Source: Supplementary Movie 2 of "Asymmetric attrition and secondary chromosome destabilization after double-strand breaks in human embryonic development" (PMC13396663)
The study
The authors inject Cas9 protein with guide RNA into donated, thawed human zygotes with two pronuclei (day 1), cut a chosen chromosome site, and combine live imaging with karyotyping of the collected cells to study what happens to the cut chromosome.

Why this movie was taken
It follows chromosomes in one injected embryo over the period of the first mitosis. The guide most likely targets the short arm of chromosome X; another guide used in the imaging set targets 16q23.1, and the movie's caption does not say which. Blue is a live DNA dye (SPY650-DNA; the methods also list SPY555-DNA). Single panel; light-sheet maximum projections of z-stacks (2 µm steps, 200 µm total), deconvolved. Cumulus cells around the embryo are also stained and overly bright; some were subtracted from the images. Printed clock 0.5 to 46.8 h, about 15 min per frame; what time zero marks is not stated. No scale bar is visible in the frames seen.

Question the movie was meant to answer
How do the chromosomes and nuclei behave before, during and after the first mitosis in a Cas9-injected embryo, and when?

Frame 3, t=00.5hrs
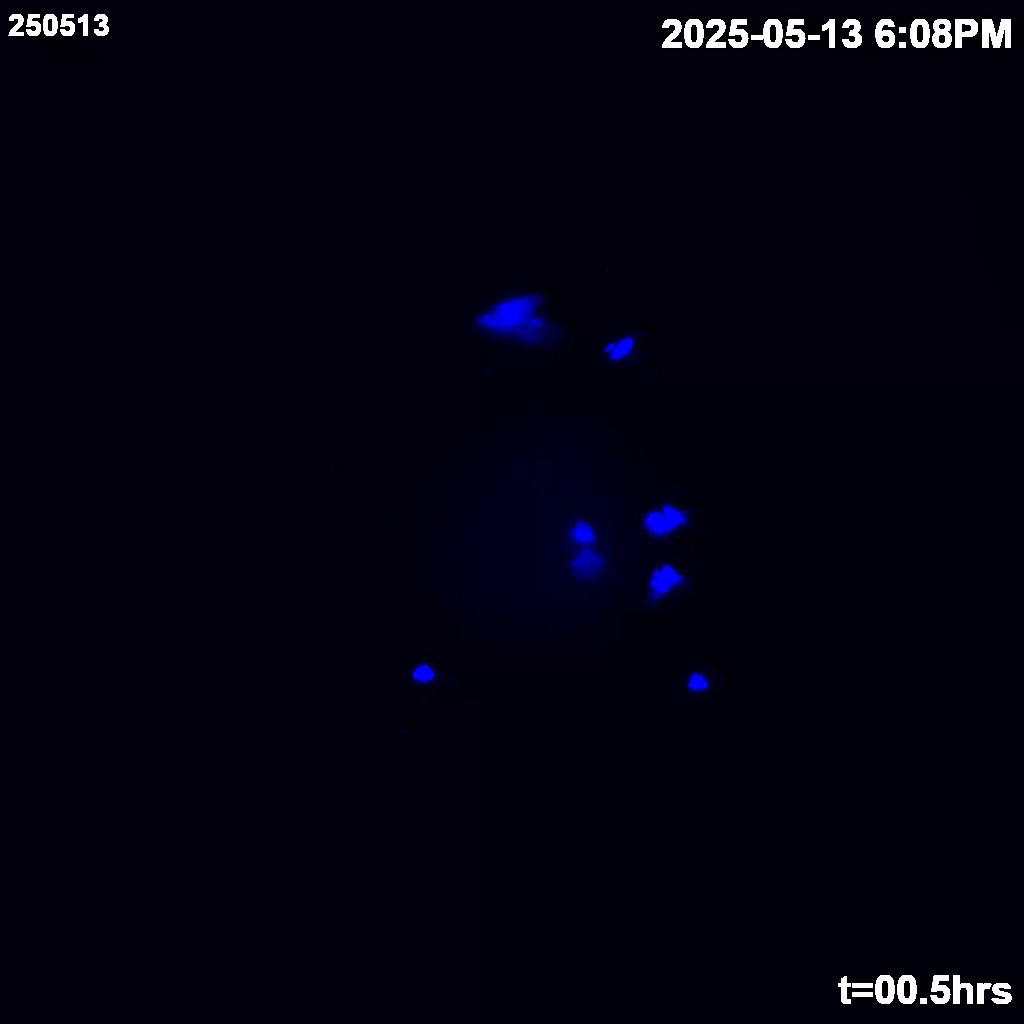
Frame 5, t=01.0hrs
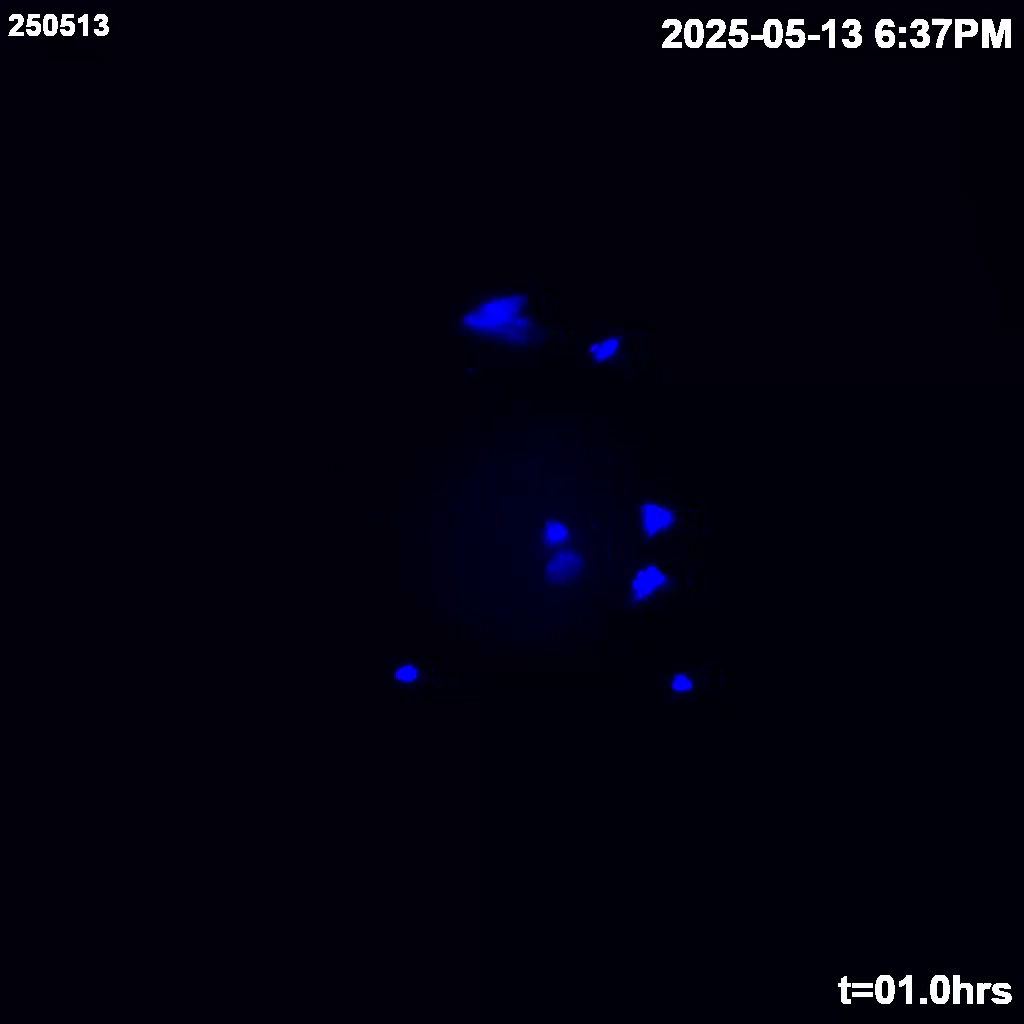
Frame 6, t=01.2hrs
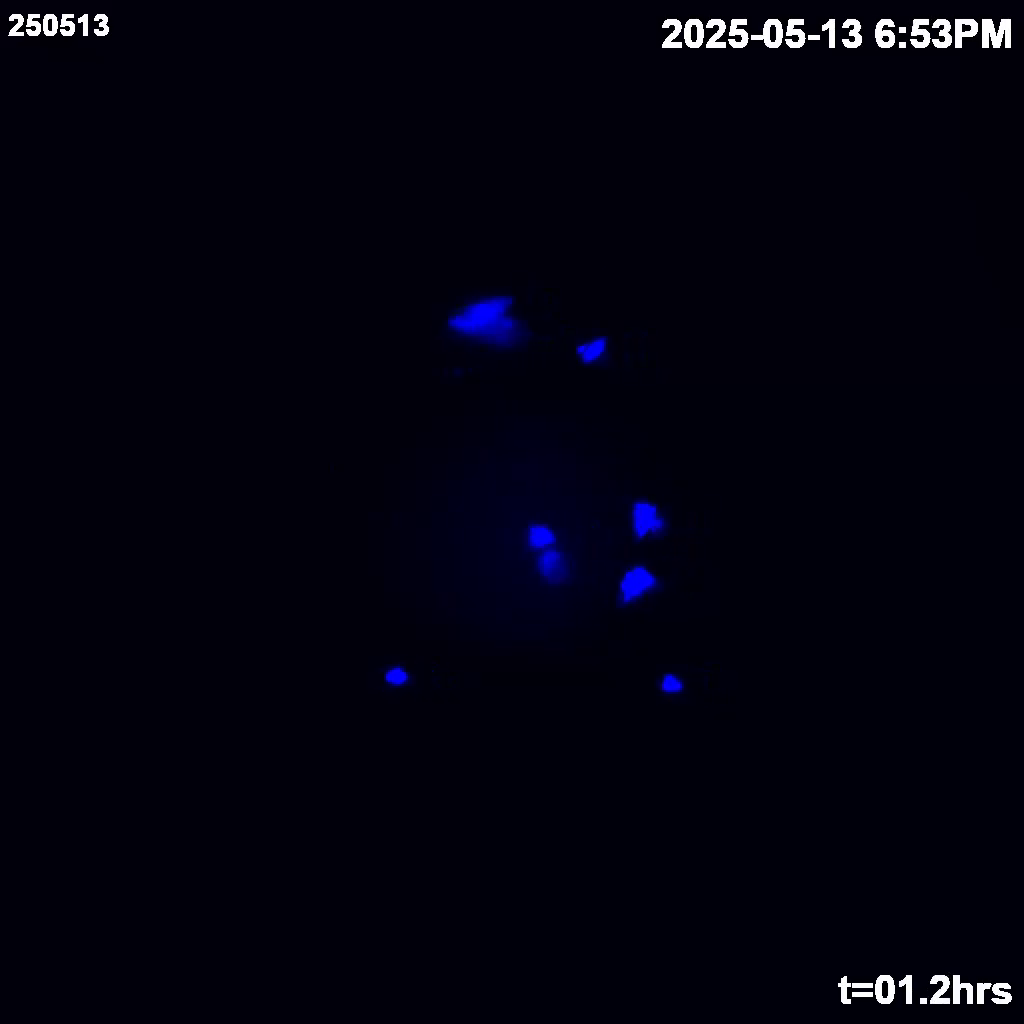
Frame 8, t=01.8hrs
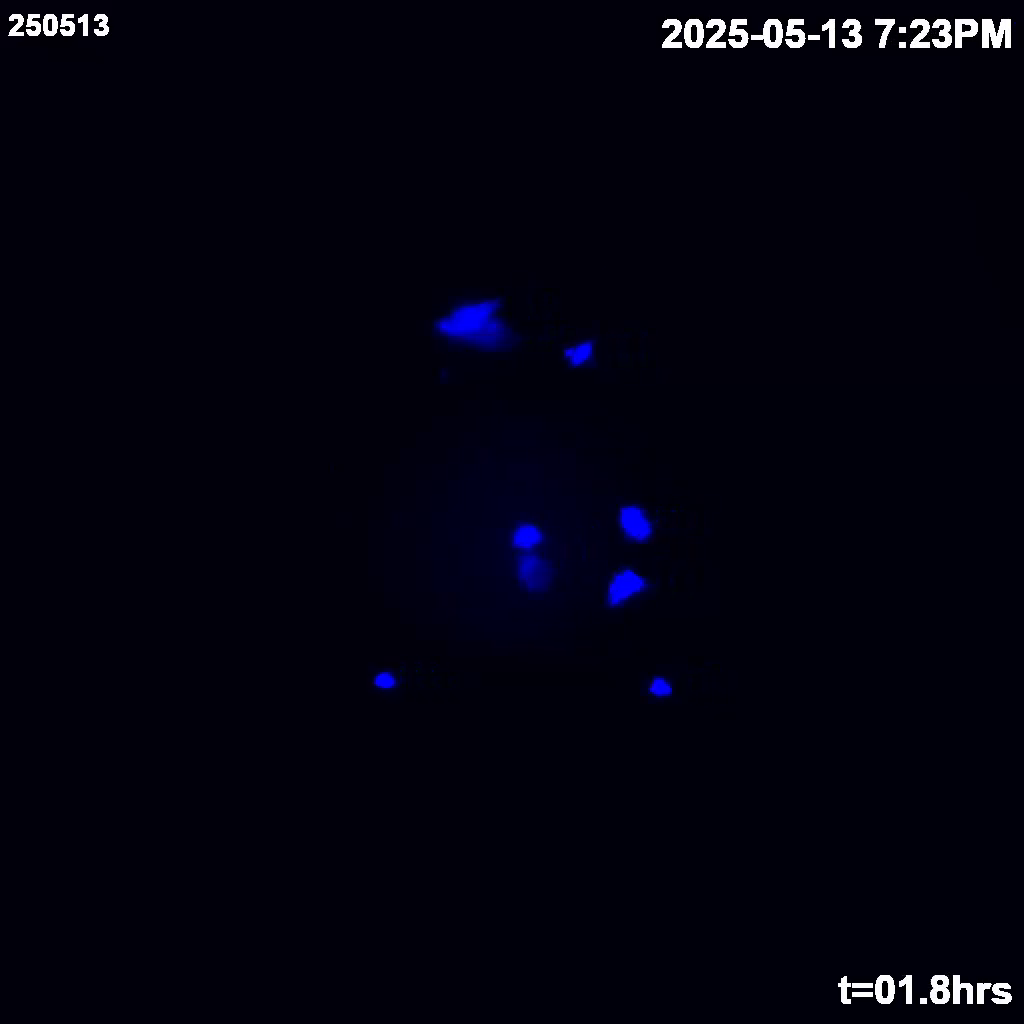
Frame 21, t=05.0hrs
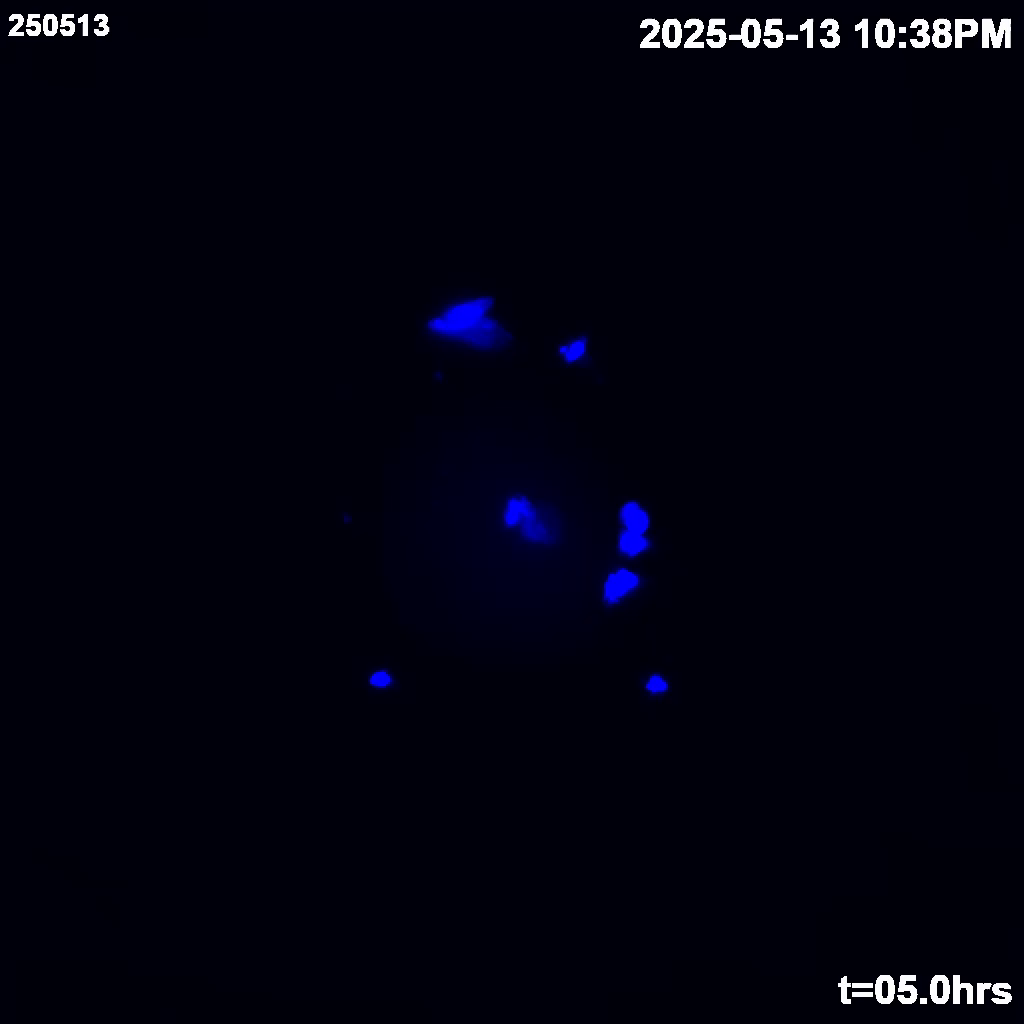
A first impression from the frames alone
Two presumed pronuclei in strongly different chromatin states for about 26 hours, yet both join one metaphase mass. Frames: one body stays small, dense and mostly uniform, while its partner is broad, dim and later granular, with rods by t=25.0. They become one condensed mass by t=27.2 and no separate compact body reappears. Known: parental pronuclei differ somewhat, but both normally decondense and replicate, and human zygotes are selected by two visible pronuclei. Inference: one genome may have condensed early, failed to decondense, or been damaged by thawing, injection or cutting. If it never replicated, single-chromatid chromosomes could have entered anaphase. A second polar body taken back onto the spindle would also fit, and would leave the diffuse nucleus unexplained as the only pronucleus unless it held both genomes.

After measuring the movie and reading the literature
One parental nucleus stays condensed before first division
In one injected human zygote, one of two touching DNA bodies stayed much more tightly packed than its partner for about 20 hours, yet both gathered into one spindle and divided; the authors already mention this as asynchronous condensation of the paternal and maternal nuclei.

Untested first. No replication, nuclear envelope or parental marker exists for this movie, and it is one embryo, so cause and mechanism are inference.

What is seen. A zygote normally holds two parental nuclei that open, copy their DNA and condense together. Here one body is brighter and denser than its partner from the first frames. The contrast is moderate for about 5 h (ratio 1.8-1.9), then strong from about 6 to 26 h (2.2 to 9.4), and vanishes by frame 108 (1.07). The partner is cloudy, then granular, then rods at frames 100-105. The dense body opens into a notched, ring-like mass, the two meet at frame 109, and one plate forms by frame 112. No compact body is left behind except the separate roving one. The first reader's observation holds, with the strong phase narrowed to about 20 h.

What counts against it. The signal sums match at frames 108-109 (214,636 and 215,422), but the merged mass then falls to 180, 157 and 125 thousand by frame 114. These saturated projections therefore cannot measure DNA content, and I withdraw them as support for replication. The early contrast also overlaps the highest value in movie 1 (1.85).

Does it repeat? In 0 of 5 other movies, two of them measured.

What it means. Parental nuclei out of step, one condensed early or never fully opened, is the best account, about 80%. An unreplicated genome is unlikely: both dissected halves in Fig. 4E have nearly balanced autosomes, with chromosome 13 and X exceptions, whereas single chromatids should scatter at random. A recaptured second polar body is not excluded by normalised copy number, but two pronuclei were confirmed at thaw.

Known or not. The paper states it in one clause, 'asynchronous condensation of paternal and maternal nuclei'. Fig. 4D-E, Supplementary Fig. 6, Source Data and the Reporting Summary add no picture or duration. The text's 24 h differs from anaphase near 29.2 h on the movie clock, whose zero is undefined. The nearest outside paper I opened is in mouse: damaged sperm delay paternal replication and cause premature paternal condensation.

What is left as new: the duration, the measured contrast, and the hint that such a long mismatch ended in nearly even segregation. EdU in sibling zygotes and allele ratios of both halves would test it. Real, but ordinary relative to the paper.

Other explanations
1. Unreplicated single-chromatid genome at anaphase: about 4%. For: compact from the first frame. Against: balanced autosomes in 2 of 2 halves, similar anaphase halves. Dense-body intensity no longer counts either way.
2. Second polar body rejoined to the spindle: about 8%. For: compact look; polar bodies collected only whenever possible; normalised copy number hides uniform triploidy. Against: two pronuclei confirmed at thaw, authors name paternal and maternal nuclei; the diffuse body would have to hold both genomes. Needed test, not possible here: allele ratios of both halves.
3. Polar body or cumulus nucleus outside the cell, overlapping only in projection: about 3%. Against: it changes shape into a ring and does not reappear through f124. For: no z-stack; signal conservation fails after f109, so hiding behind the plate is not excluded by intensity alone.
4. Failed decondensation since fertilisation versus early condensation: not separable, because filming starts with the body already compact; both sit inside the 80%.
5. Display, focus or saturation artefact: about 5%. Against: different textures side by side, rods resolved in one only.

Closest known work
PMC13396663 (opened): same embryo, named asynchronous condensation; left over here are only the duration, the measured contrast and the replication inference.
PMC3576397 (opened), nearest outside paper: mouse zygotes with severe sperm DNA damage delay paternal replication up to 12 h, and 77% of paternal complements show premature condensation. Same: parental genomes out of step. Differs: mouse, spreads, sperm damage, heavily abnormal chromosomes.
PMC9643329 (opened by keyword): live first human mitosis; no passage on asynchronous condensation matched.
PMC11199590 (opened by keyword): first human spindles and multinucleation; no match.
PMC3941419 (abstract only): irradiated human sperm in hamster oocytes, premature condensation.
PMC9528162 (abstract only): bovine parental genomes segregating apart; here together.

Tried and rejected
My first claim that summed signal is conserved on merging was withdrawn as evidence of DNA content: it holds at f108-109 and fails by f114. The claim of strong contrast for 26-27 h was narrowed to about 20 h. Two-cluster splitting rejected as it mixes halo and body. Fig. 4D scale bars not used, since panels gave inconsistent pixel sizes. Early sums not used because bodies overlap. Of three crops in a check, the last missed the pair and was discarded. Nine literature searches in all found no closer open human case.

